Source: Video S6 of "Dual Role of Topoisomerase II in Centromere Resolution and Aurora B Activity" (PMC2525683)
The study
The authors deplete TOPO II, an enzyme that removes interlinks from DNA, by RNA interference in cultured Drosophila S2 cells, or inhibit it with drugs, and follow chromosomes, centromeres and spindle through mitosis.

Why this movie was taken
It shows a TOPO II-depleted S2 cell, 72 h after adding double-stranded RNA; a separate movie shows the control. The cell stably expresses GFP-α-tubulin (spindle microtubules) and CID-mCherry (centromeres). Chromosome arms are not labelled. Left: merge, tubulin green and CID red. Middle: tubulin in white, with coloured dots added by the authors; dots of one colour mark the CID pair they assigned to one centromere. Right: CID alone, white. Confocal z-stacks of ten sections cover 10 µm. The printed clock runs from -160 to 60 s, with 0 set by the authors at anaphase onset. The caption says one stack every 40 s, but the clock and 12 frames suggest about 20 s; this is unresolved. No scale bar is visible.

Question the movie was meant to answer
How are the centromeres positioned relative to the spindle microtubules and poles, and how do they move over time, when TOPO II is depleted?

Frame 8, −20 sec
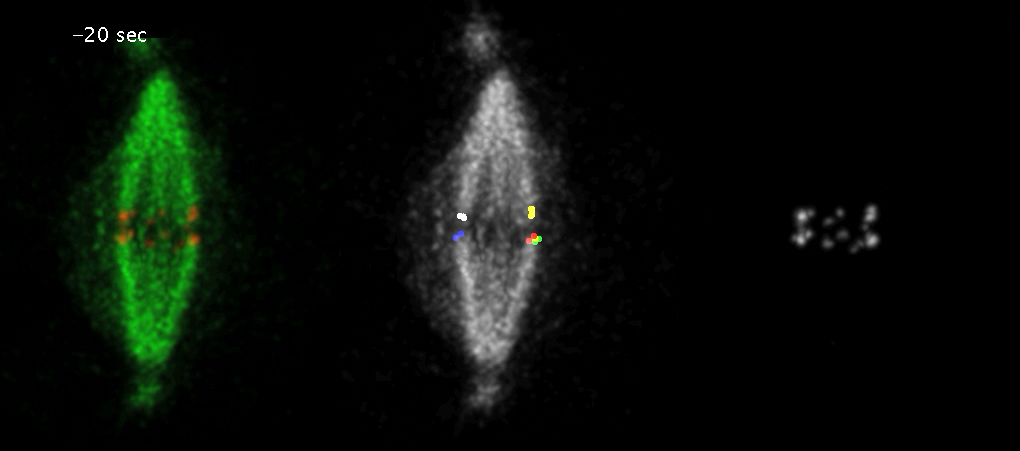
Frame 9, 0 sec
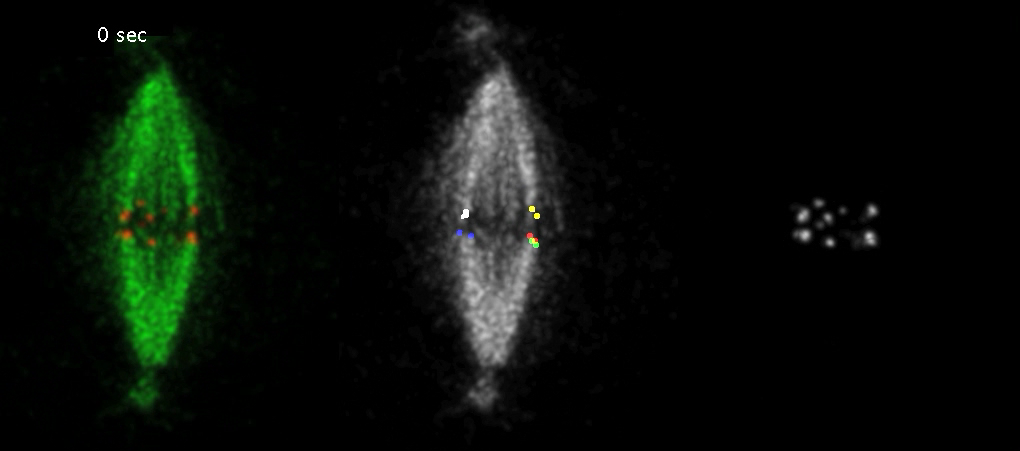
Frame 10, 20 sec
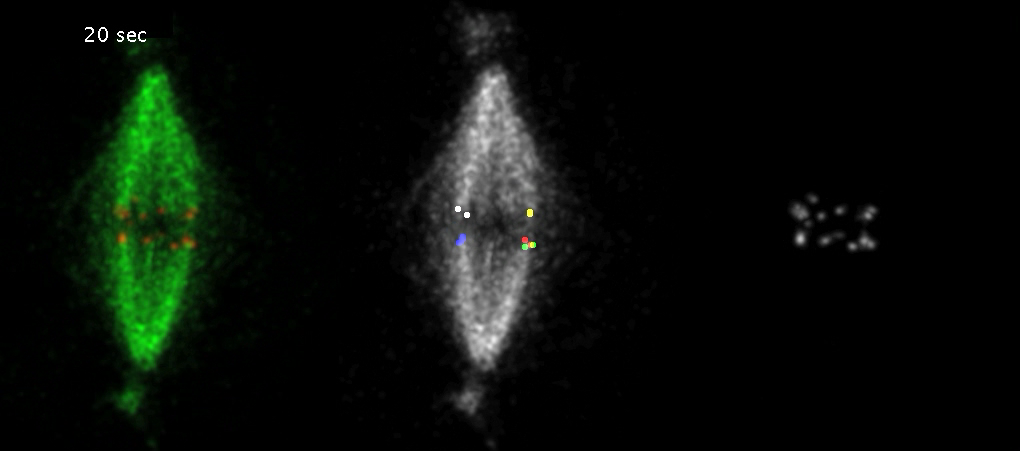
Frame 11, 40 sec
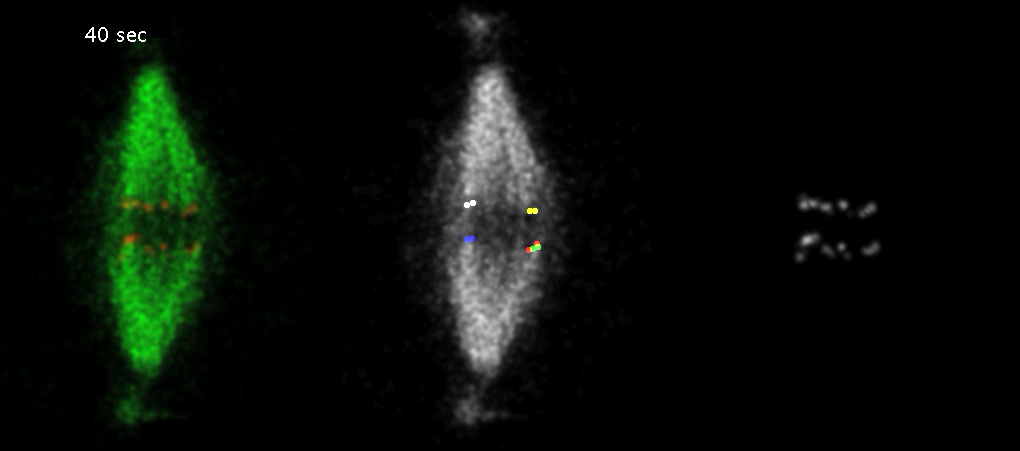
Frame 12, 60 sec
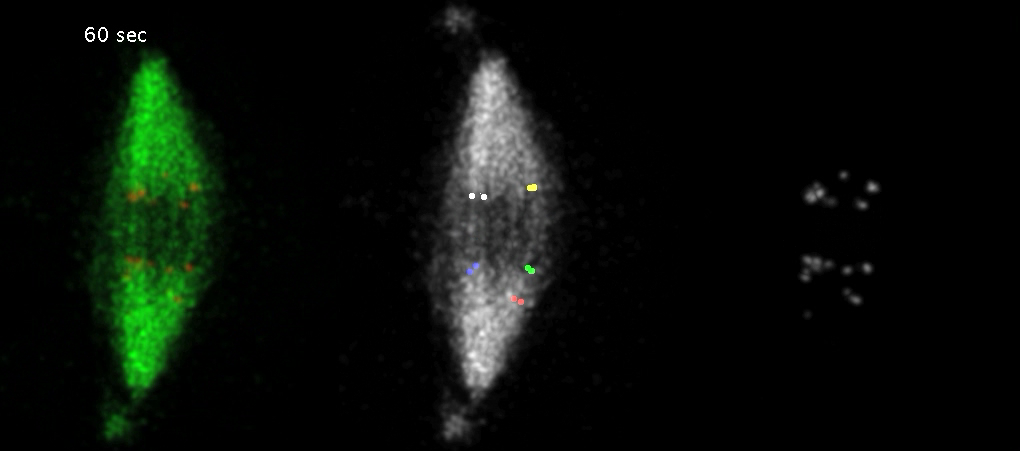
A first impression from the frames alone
The rows separate as near mirror images, although the assigned pairs predict an unequal 2:3 split. The dots put white and yellow toward one pole and blue, green and red toward the other, so whole marked chromosomes would go 2:3. Yet at 40 s the rows contain similar numbers of CID spots arranged almost opposite one another, as expected if each spot faces its own sister. Syntely could still give matching rows by chance or because non-sisters are entangled, and the unmarked centromeres could restore the count. The mirror order is an internal challenge to the pairing that the movie itself could test.

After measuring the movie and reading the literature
One pair label in a chromosome movie switches spots
The two centromere rows carry nearly equal signal as they separate, which does not test the authors' pairing; but one of the five pair labels in this one cell jumps between two separate spots, so that label cannot be trusted to follow one chromosome.

Correctly attached sister centromeres face opposite poles and end in opposite rows. The source paper says that without TOPO II many sisters face one pole and travel together. The first reader saw nearly mirror-image rows, although the labels send two marked chromosomes up and three down.

Two limits come first. Only a projection of one cell is available, so which spots are sisters cannot be tested. And my label test covers one of five labels, with no control movie.

The balance is real but uninformative. Summed CID differs by 3-8% between rows in frames 9-12, although another boundary gives up to 25% in frame 9. Unmarked chromosomes could restore the count, and random one-pole attachment gives such balance in about 10-25% of simulations. Mirror order is not established: at frame 11 matching is not significantly better than chance (p = 0.08-0.14) and a flipped row fits better. The test is weak, since control anaphase in Video S1 falls short too. So the argument as first written neither refutes nor supports the labels.

The labels themselves are more telling. In 2 of 11 transitions the yellow label leaves a clearly nearer spot. From frame 4 to 5 it steps 18.8 px where a spot lies 5.0 px from the expected position and drift is about 1 px; from 5 to 6 it returns although a spot lies 1.0 px away. Both spots are visible in these frames. In 6 to 7 the nearest spot agrees with the authors, so the history is not all in my favour.

One late-arriving couple also stands out. The green label marks only its lower spot. The two travel towards the plate 16-25 px apart, with well-matched steps in one of three transitions, and then appear to join opposite rows. Bi-oriented sisters would do this, but so might two chromosomes, and the upper spot is dim in two frames. Dots within a label are typically 6.3 px apart, below the 7.5 px spot width.

For this right-hand group I put ordinary two-pole attachment at about 0.5 and the authors' reading at about 0.4. Visible doublets and right-hand intensity in frames 9-10 favour the authors; frames 11-12 do not.

Figure 3B presents this cell as clear one-pole attachment. The paper's other evidence, including doublets in Video S4 and spindle-collapse assays, is untouched. The nearest independent paper found no unseparated sisters in weak Top2 mutant brains. Blinded pairing in the original z-stacks would decide.

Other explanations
1. The authors are right: each doublet holds two sisters going to one pole and unmarked chromosomes balance the count. About 0.4. For: doublets here and, clearly, in S4; the separate spindle-collapse assay; right-hand intensity in frames 9-10. Against: yellow's switch and the unlabelled travelling partner. One wrong label would not by itself make the attachment amphitelic.
2. Balanced rows by chance under random syntely. Not excluded: 21-25% of simulations with 10-14 equal chromosomes, 9-10% with unequal CID.
3. The travelling couple are two different chromosomes. Part of rival 1; not excluded without arms or z-stacks.
4. Display, drift or bleaching artefact. Unlikely for the 18.8 px step: drift there is about 1 px; no repeated frames; bleaching affects both rows.

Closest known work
PMC2525683 (opened; source): same cell, labelled pairs read as syntelic; label consistency not discussed in what I read. PMC4207652 (opened, passages; nearest independent paper): weak Top2 mutant fly brains show bridges but no whole lagging chromosomes with unseparated sisters, so centromere resolution seems unaffected, unlike S2 cells; different tissue and milder loss, no re-analysis of this movie. PMC4207608 (opened, passages): Top2 RNAi in oocytes; does not test pairing. PMC9191203 (abstract only): 3D kinetochore tracking and pairing software. What is left as new is only the label switch and the partly labelled couple in this one movie. No correction or re-analysis found; that search covers PubMed Central titles and abstracts only.

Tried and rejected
Mirror matching against random and flipped rows: not decisive, weak positive control. Row totals: balanced, but often so by chance. Right-hand intensity as a 1:2 test: 0.6 to 1.8 across frames 9-12, depending on frame and boundary. Brightness of isolated spots as a count of CID copies: 4,300 to 14,100, too variable. S5 frames 16, 24 and 25 and S1 frame 47 gave a false row and were discarded. A 144 px white-dot separation is a segmentation error. First CID crop used wrong columns, redone in a check.

